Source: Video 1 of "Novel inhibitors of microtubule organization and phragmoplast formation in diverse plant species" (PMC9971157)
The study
The authors culture Arabidopsis thaliana ovules in vitro, test chemical libraries on the zygotes inside them, and study selected compounds further by live imaging in several kinds of plant cell.

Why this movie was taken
To follow living zygotes in the presence of two compounds from the screen. Four panels, left to right, labelled in the frames: DMSO (solvent control), oryzalin (a known microtubule inhibitor, for comparison; 1 µM), PD-180970 and PP2 (known in animals as inhibitors of the tyrosine kinases Bcr-Abl and Src; 10 µM). The zygotes carry a two-colour marker driven by the WOX2 promoter: H2B-GFP labels nuclei (histone; green) and tdTomato-LTI6b labels the plasma membrane (a red protein, apparently the magenta here). Confocal maximum-intensity projections, one every 10 min; the printed clock (h:min from the first frame) runs from 00:00 to 20:00. Scale bar 10 µm.

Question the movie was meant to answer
How do the nucleus and the cell boundaries of the zygote behave over time under each treatment, and do the treatments differ?

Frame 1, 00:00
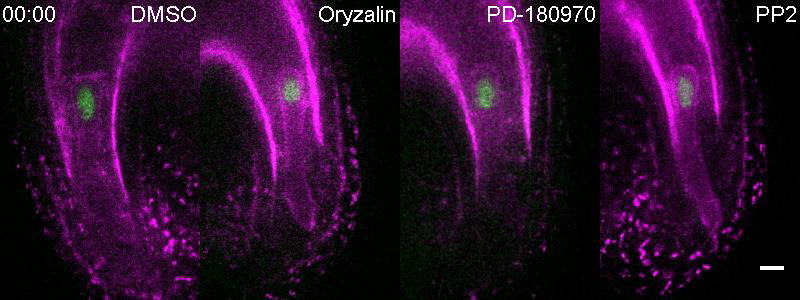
Each panel follows one fertilized egg cell inside its ovule, and all four are still single, polarized zygotes. H2B-GFP fills one nucleus per cell, round to oval with no compact chromosome figure, so they appear to be in interphase. Each nucleus lies beneath the apical dome that projects into the embryo sac, while the cell body runs toward the micropyle, most clearly in PP2. tdTomato-LTI6b outlines the zygotes only faintly; the much stronger flanking lines probably mark the embryo sac boundary, and the puncta in the surrounding maternal tissue are probably autofluorescent.

From other work, the Arabidopsis zygote elongates along this axis, with transverse cortical microtubules restricting its width and actin helping move the nucleus apically. It then divides asymmetrically: a microtubule spindle separates the chromosomes, and a phragmoplast builds a transverse wall between a small apical cell, the main founder of the embryo, and a longer basal cell that forms mostly suspensor.

Oryzalin, which binds tubulin and blocks polymerization, shows what losing microtubules does to these steps. The test is whether PD-180970 and PP2 alter them similarly. Plants lack clear Src or Abl counterparts, so their targets here are open. Oryzalin's rounder nucleus could be ordinary variation; no treatment effect can be read yet.

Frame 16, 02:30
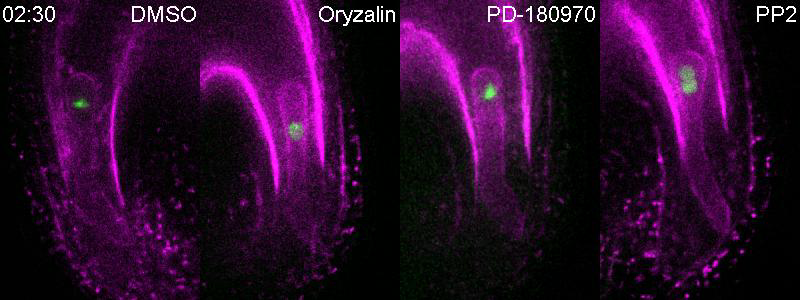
The four zygotes have entered mitosis at different times, and their chromosomes are now behaving differently. The DMSO zygote stays in interphase through 02:20, then lines its chromosomes up in a compact plate across the cell axis by 02:30, as expected on a working spindle.

The oryzalin zygote condenses its chromatin by 00:20 and holds it as one drifting clump through 01:50, never as two sets. By 02:00 a single larger, rounder nucleus has begun to re-form, and it then shifts toward the base. Without a spindle, the cell probably slipped out of mitosis with unseparated chromosomes.

The PD-180970 zygote condenses at 01:20 and keeps a single irregular clump from 01:30 to 02:30, suggesting a spindle defect, though a delay remains possible.

The PP2 zygote forms a transverse plate at 00:30-00:40 and separates two sets along its axis by 00:50, so its spindle worked. The daughter nuclei then enlarge and come into contact by 02:30, with no clear membrane between them. A phragmoplast and new wall would normally keep them apart, so cytokinesis has probably failed, although the faint membrane marker could hide a thin partition.

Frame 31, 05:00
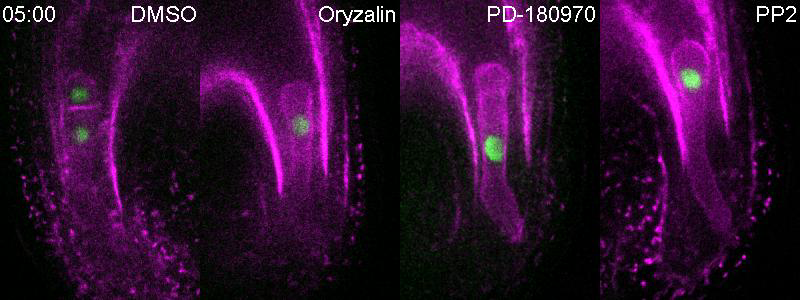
The DMSO zygote completes a normal asymmetric division: its chromosome plate splits into two sets by 02:50, and LTI6b marks a transverse partition between the re-forming nuclei by 03:20, leaving a short apical and a longer basal cell. The phragmoplast has therefore probably built a cell plate within about 50 minutes of the chromosome plate. Even this weakly labelled cell shows its partition, so the absence of one elsewhere is informative.

The PD-180970 zygote never separates its chromosomes. It keeps them condensed for about two hours; the clump then moves about 20 µm basally between 03:00 and 03:40 and swells into one large, irregular nucleus, repeating the oryzalin sequence and favouring mitotic slippage from spindle failure over simple delay. The oryzalin cell remains undivided with one nucleus.

In PP2, the two nuclei overlap from 02:40 and look like one rounded mass by 05:00, with no partition. The mass lengthens and turns at times, as two nuclei rolling over each other would, so overlap in the projection is as likely as fusion. Either way, the missing partition strengthens the case for failed cytokinesis, and PP2 appears to block a later step than PD-180970.

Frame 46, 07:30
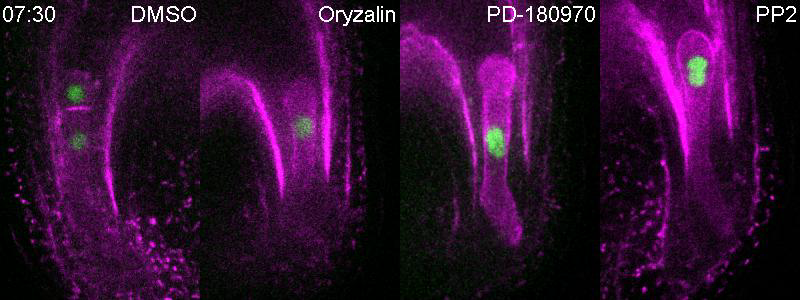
The PP2 zygote is binucleate rather than carrying one fused nucleus. Its H2B-GFP mass resolves into two touching lobes by 05:20 and shows them again at 05:50, 06:40 and 07:30, looking more merged in between. The rounded shape at 05:00 was therefore mostly overlap in the projection. Still no partition lies between the nuclei, which supports failed cytokinesis after successful chromosome separation.

The DMSO daughters stay separated by their wall and do not divide again. The basal nucleus dims relative to the apical one, probably because WOX2 becomes confined to the apical lineage, as known from other work (PMC13062709), though depth could contribute.

The oryzalin and PD-180970 cells each remain undivided with one interphase-like nucleus; the lobed outline in PD-180970 may reflect a nuclear envelope re-formed around scattered chromosomes. The PD-180970 apical dome widens to about 16 µm above a neck of about 11 µm. PP2's dome has reached about 15 µm while still growing forward, so this width alone does not yet show that cortical microtubules have stopped restraining PD-180970.

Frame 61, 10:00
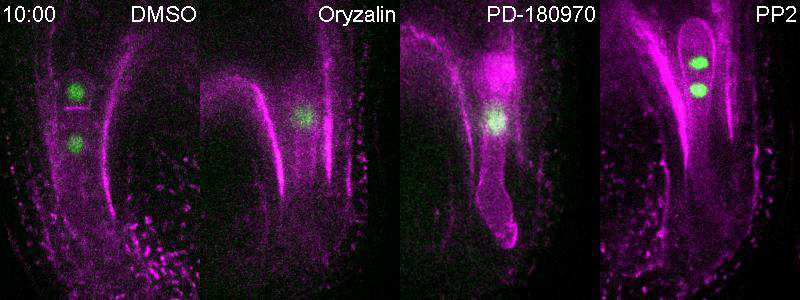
The PP2 zygote goes through a second mitosis without having divided. Its two nuclei separate into distinct bodies by 08:20, move further apart and become more compact by 09:30, then give way to a single chromosome plate across the cell axis at 09:40. By 09:50 that plate has split into two sets. Both nuclei therefore probably entered mitosis together and pooled their chromosomes on one shared spindle, which requires common cytoplasm. This is the strongest evidence yet that the first cytokinesis failed; each new set is probably tetraploid. Chromosome separation clearly still works, and the apical dome keeps extending, so PP2 spares the cell cycle and tip growth.

The PD-180970 zygote remains undivided, with one rounder nucleus now nearer its bulbous apex; a shift in focus makes further swelling hard to judge. Oryzalin's single nucleus also moves slightly apically. The DMSO daughters stay in interphase, but the basal nucleus is brighter again, which weakens my WOX2 explanation for its dimming.

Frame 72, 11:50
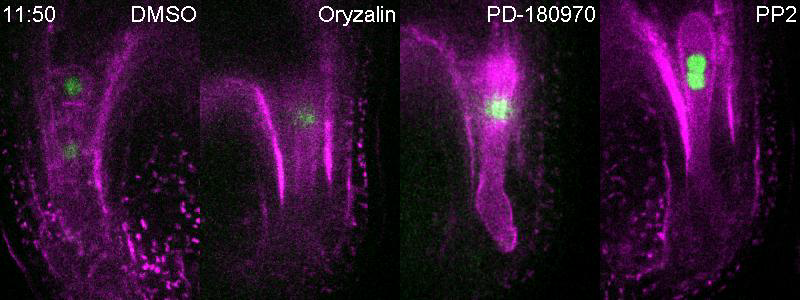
The PP2 zygote repeats its first failure: chromosomes separate, but the cell does not divide. After the shared anaphase, its two sets swell into round nuclei by about 10:40, draw together from 11:00 and touch by 11:50. No LTI6b partition appears between them, although the marker outlines this cell's apex well, so a hidden wall is less likely than after the first mitosis. DMSO had a visible partition within about 50 minutes of its chromosome plate; PP2 has none more than two hours after its own. Phragmoplast formation or cell plate assembly has therefore probably failed again, with no barrier to stop the nuclei from coming together.

In DMSO, the basal nucleus continues its slow drift away from the wall; both daughters remain in interphase.

PD-180970's single nucleus moves up beneath the apex. From 11:10 to 11:40 it loses about a third of its projected area, turns patchy and flattens across the cell axis, which suggests a second chromosome condensation, though blur hides its detail. Oryzalin's nucleus also contracts abruptly at 11:40, from a broad disc to small bright patches, so it too is probably entering another mitosis.

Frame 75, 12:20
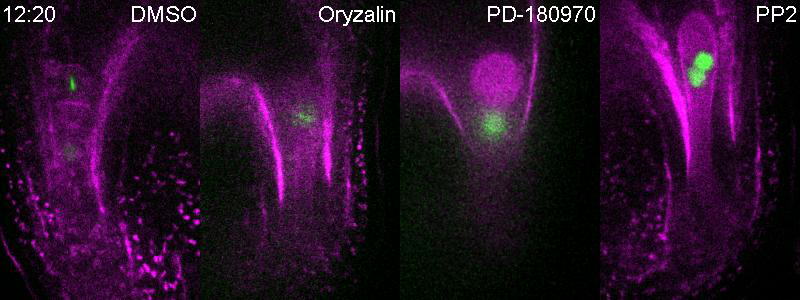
The DMSO apical cell enters its next mitosis with its division axis turned by 90°. Its nucleus is still interphase-like at 12:10, but by 12:20 H2B-GFP is a thin plate parallel to the embryo axis, unlike the zygote's transverse plate. The spindle therefore probably lies crosswise, setting up the longitudinal wall known to begin embryo proper formation. The basal nucleus is dim in this frame, but so is the background, and no chromosome figure shows that it too is dividing.

This plate comes nearly 10 hours after the zygote's; PP2's two mitoses were about 9 hours apart, so PP2 probably leaves cell cycle timing largely intact. PP2's second plate stayed transverse, perhaps because the undivided cell kept its elongated shape. Its two nuclei now shift around each other in contact, with no partition.

PD-180970 probably leaves a second mitosis without separating its chromosomes. Its H2B-GFP is a small bright spot under the swollen apex at 12:00, is larger by 12:10, and by 12:20 is one rounder, fainter body some 8 µm nearer the base while the apex stays put, as after its first slippage. Focus also changes here, so this is not certain. Oryzalin's chromatin stays in small bright patches, probably still condensed.

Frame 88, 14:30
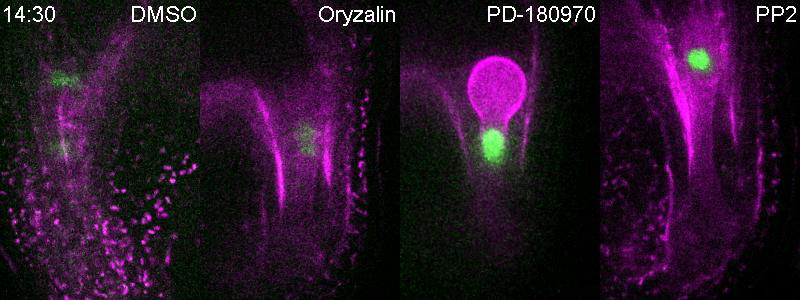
The DMSO apical cell completes the chromosome separation its crosswise spindle set up: two H2B-GFP sets stand side by side by 12:30 and remain as paired daughter nuclei, supporting the 90° turn in division axis. A new longitudinal wall is expected, but none is resolved between them; the longitudinal LTI6b-channel line that appears lies below this pair, toward the basal nucleus, so I would not call it that wall.

PD-180970's nucleus sinks a further 7 µm by 12:50, completing a return toward the base like the one after its first slippage. Better focus from 14:10 shows LTI6b following a spherical apex, about 24 µm wide, into a narrow neck, with one larger, smooth oval nucleus at its base and no membrane across. Growth has probably become isotropic apically, as expected if cortical microtubules fail.

Oryzalin's chromatin stays in small bright spots until about 14:00; by 14:10 a larger, elongated nucleus lies nearer the base. This resembles its first slippage, so a second mitosis without separation is probable, although the signal is dim.

PP2's nuclei stay in contact without a partition and look like one mass by 14:30, probably because one lies in front of the other.

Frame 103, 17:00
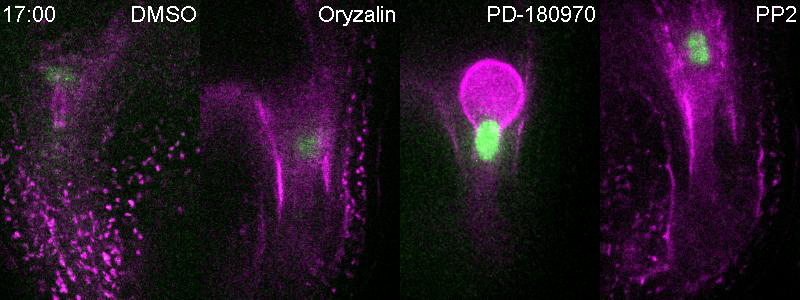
The PD-180970 cell keeps growing without dividing. Its LTI6b-lined apex widens by roughly a tenth and stays almost spherical, fitting wall expansion with little directional restraint. Its single H2B-GFP nucleus moves apically into the neck by 16:10 and stays there, so some nuclear transport persists, probably along actin. Brighter H2B-GFP over a larger area fits continued reporter expression and a nucleus that gained DNA without dividing, though near-saturation and focus could contribute. No chromosome figure appears in this interval.

PP2 is still binucleate: two nuclei stack along its axis from 15:40 without a partition, so the single mass at 14:30 was overlap, not fusion.

In DMSO, the apical daughters remain paired. The LTI6b-channel line below them now resolves into two parallel lines only about 4 µm apart, much narrower than the roughly 10 µm partition seen earlier. No division of the basal cell was seen, so their identity is unclear; overlying tissue is as likely as part of the basal cell. The basal nucleus fades almost completely.

Oryzalin keeps one rounder nucleus, consistent with re-formation after its probable second failed mitosis. It wanders up and down the cell by several micrometres, as if nothing holds it in place.

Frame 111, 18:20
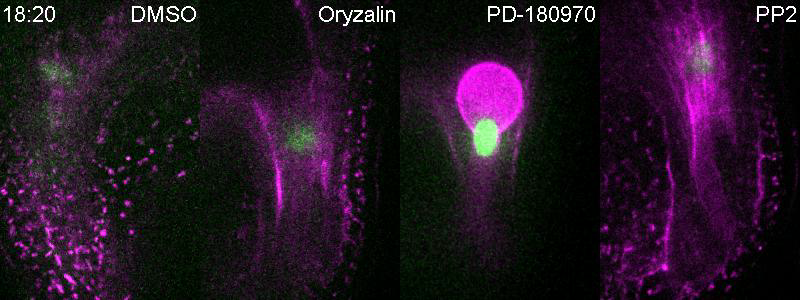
No cell divides in this interval, and PD-180970 and oryzalin still each show one nucleus in an undivided cell. In PD-180970, expansion has nearly stalled: the spherical apex is almost the same width, and its H2B-GFP nucleus stays in the neck. LTI6b now covers the sphere instead of mainly tracing its rim, probably because more of the curved surface lies in the projected planes, although internalized marker could add to it. Oryzalin's nucleus shifts slightly apically, without any chromosome figure.

PP2's stacked nuclei lose their separate outlines by about 17:30 and then dim. The intervals between earlier divisions would make a third mitosis plausible soon, but no plate or separating sets appear. Longitudinal LTI6b-channel lines sharpen across and beside the nuclei as they fade, so a change in focus or overlying tissue explains the dimming better than mitotic entry or fusion. No transverse partition appears.

DMSO's apical daughters remain side by side until their signal becomes too weak to separate, so the fading says little about their cell cycle.

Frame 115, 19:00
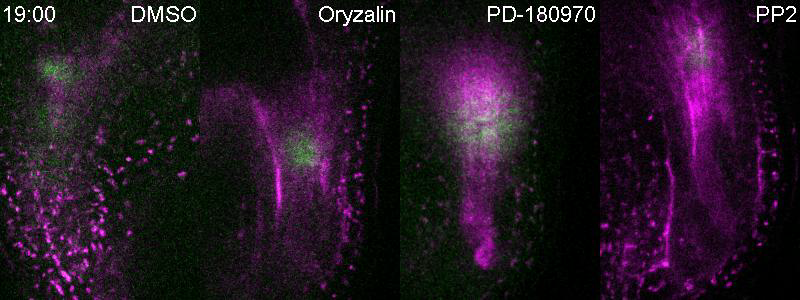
No cell divides in this interval, and the clearest new evidence concerns the shape of the PD-180970 cell. Deeper focal planes reveal its basal part: LTI6b runs from the swollen apex down a narrow, slightly bent stalk toward the micropyle, with no second nucleus and no resolved partition. This supports one undivided cell that has kept its apical-basal polarity and ballooned mainly at its apex, probably because growth is concentrated there. At 18:50, in focus, the sphere is the same width and one oval nucleus has moved several micrometres apically, into the junction of neck and sphere. It made a similar ascent before its probable second condensation. The spread, patchy H2B-GFP at 19:00 is too far out of focus to show whether chromosomes are condensing.

Oryzalin's single nucleus moves back basally by roughly half its diameter, mostly by 18:40, reversing its earlier apical shift. It may be drifting without a stable position.

PP2 is now over nine hours past its second chromosome plate, so a third mitosis could be due, but its dim signal shows neither a plate nor a partition. DMSO is unchanged.

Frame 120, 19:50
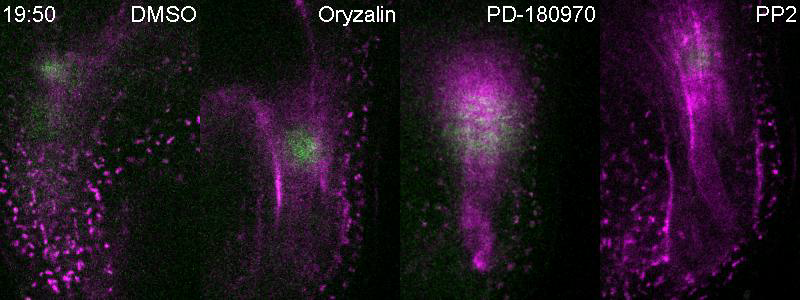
No cell visibly divides in this interval, so the differences between treatments are stable. The PP2 zygote is now just over 10 hours past its second chromosome plate, longer than its first interval, yet it shows no third mitosis. Either its cycle has slowed or the weak, blurred H2B-GFP hides one, so my idea that PP2 leaves cycle timing intact rests on a single interval. A faint LTI6b-channel band, probably the cell's elongated basal body, runs toward the micropyle without a visible transverse partition. PP2 therefore still fits failed cytokinesis in a cell that kept its elongated form.

PD-180970 keeps its swollen apex and narrow stalk, but its nucleus is out of focus throughout, so the banded H2B-GFP cannot show whether chromosomes are condensing. Oryzalin's single nucleus stays in place, so its basal shift does not continue. Both resemble spindle failure. Only PD-180970 shows marked ballooning, but oryzalin's apex has not been resolved since about 08:00, so this need not be a real difference. In DMSO, the basal nucleus is barely detectable and the apical pair unresolved.

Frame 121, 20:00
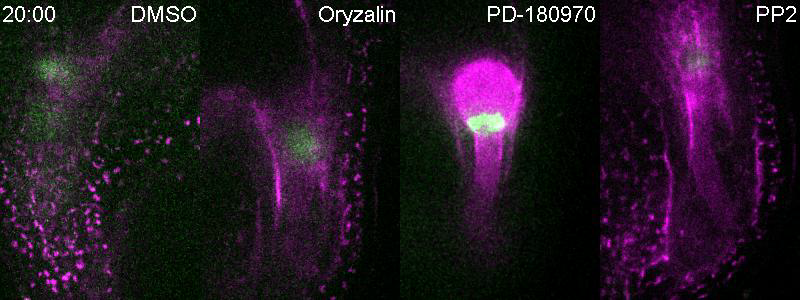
The PD-180970 zygote ends the movie as one undivided cell whose chromosomes may be condensing again. As focus returns, LTI6b outlines an unchanged spherical apex above a narrow stalk, with no second set or resolved partition. The H2B-GFP body has changed from the upright oval last seen in focus at 18:50 to a transverse bar, about 16 by 9 µm, at the junction of sphere and stalk, with a notch on its basal side. A rise toward the apex followed by transverse flattening also came before its probable second slippage, about nine hours earlier, so a third mitotic entry is plausible. A lobed interphase nucleus cannot be excluded from this single, nearly saturated frame.

The other three cells do not visibly change. Over 20 hours, DMSO divided asymmetrically and its apical nucleus later divided crosswise. Oryzalin and PD-180970 never separated their chromosomes, although each probably tried twice, consistent with spindle failure; PD-180970's ballooning suggests that directional growth control was lost too. PP2 separated chromosomes twice without a visible partition, pointing to a cytokinesis defect. Microtubules were not imaged and each treatment is one cell, so the molecular targets remain open.

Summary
The Arabidopsis zygote elongates along its apical-basal axis. A spindle then separates its chromosomes, and a phragmoplast is known to build the wall between the daughters. The DMSO zygote forms a chromosome plate at 02:30, two sets by 02:50 and a visible LTI6b partition by 03:20, leaving a short apical and a longer basal cell. The apical cell forms its next plate at 12:20, turned by 90°, and its chromosomes separate by 12:30.

The oryzalin zygote condenses its chromatin from 00:20, then re-forms one nucleus from 02:00. PD-180970 does the same later, with a clump from 01:30 to about 03:40, and its apex then balloons into a sphere. Both probably slipped out of mitosis without a working spindle, and both probably did so again: PD-180970's nucleus shrinks and flattens at 11:10-12:00, oryzalin's breaks into small bright spots from 11:40 to about 14:00, and each then re-forms one larger nucleus nearer the base.

The PP2 zygote separates chromosomes by 00:50 but shows no partition, and its nuclei come into contact by 02:30. It forms one shared plate at 09:40, splits it by 09:50 and again builds no visible wall, so cytokinesis probably failed twice.

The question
The movie answers this partly: the treatments clearly differ, but the causes are inferred. DMSO gives two nuclei separated by a membrane (03:20, 07:30), then an apical division with a turned axis (12:20). Oryzalin and PD-180970 each keep one nucleus in an apparently undivided cell (07:30 to 20:00), and PD-180970 obviously swells at its apex (14:30, 18:20). PP2 becomes binucleate without a partition (07:30, 12:20) while its dome keeps extending. PD-180970 therefore resembles a spindle defect and PP2 a cytokinesis defect. Microtubules are unlabelled here, but in the paper's microtubule movie of other zygotes DMSO and PP2 form dense division arrays, whereas the signal stays diffuse in oryzalin and PD-180970, which supports this reading. Each treatment is one cell, and weak, blurred late signal could hide events, especially in DMSO, oryzalin and PP2.

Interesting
1. PD-180970's apex balloons to about 25 µm above a narrow stalk. Growth may lose directional restraint while staying concentrated apically, or the compound may affect the wall or turgor. Oryzalin's apex widens only slightly before it leaves focus here, but in the microtubule movie the oryzalin zygote also swells at its apex, so ballooning is probably shared rather than specific to PD-180970. Dose series with cortical microtubule and cellulose synthase markers would test the cause.

2. PP2's two nuclei give way to one plate (09:40) and then two sets (09:50). Shared cytoplasm probably synchronized them and let one spindle collect both chromosome complements, giving tetraploid sets. I am fairly confident of the shared plate, less of ploidy. Tubulin and centromere markers, with DNA quantification, would test it.

3. Failed divisions do not obviously stop the cycle. Mitotic entries are about 9 hours apart in PP2, nearly 10 in DMSO and probably PD-180970, and about 11 in oryzalin; PD-180970's transverse H2B-GFP bar at 20:00 could be a third entry. The first mitoses are clear, but the second ones in oryzalin and PD-180970 rest on dim or blurred signal. A cell cycle reporter with DNA quantification would test whether ploidy doubles each time.

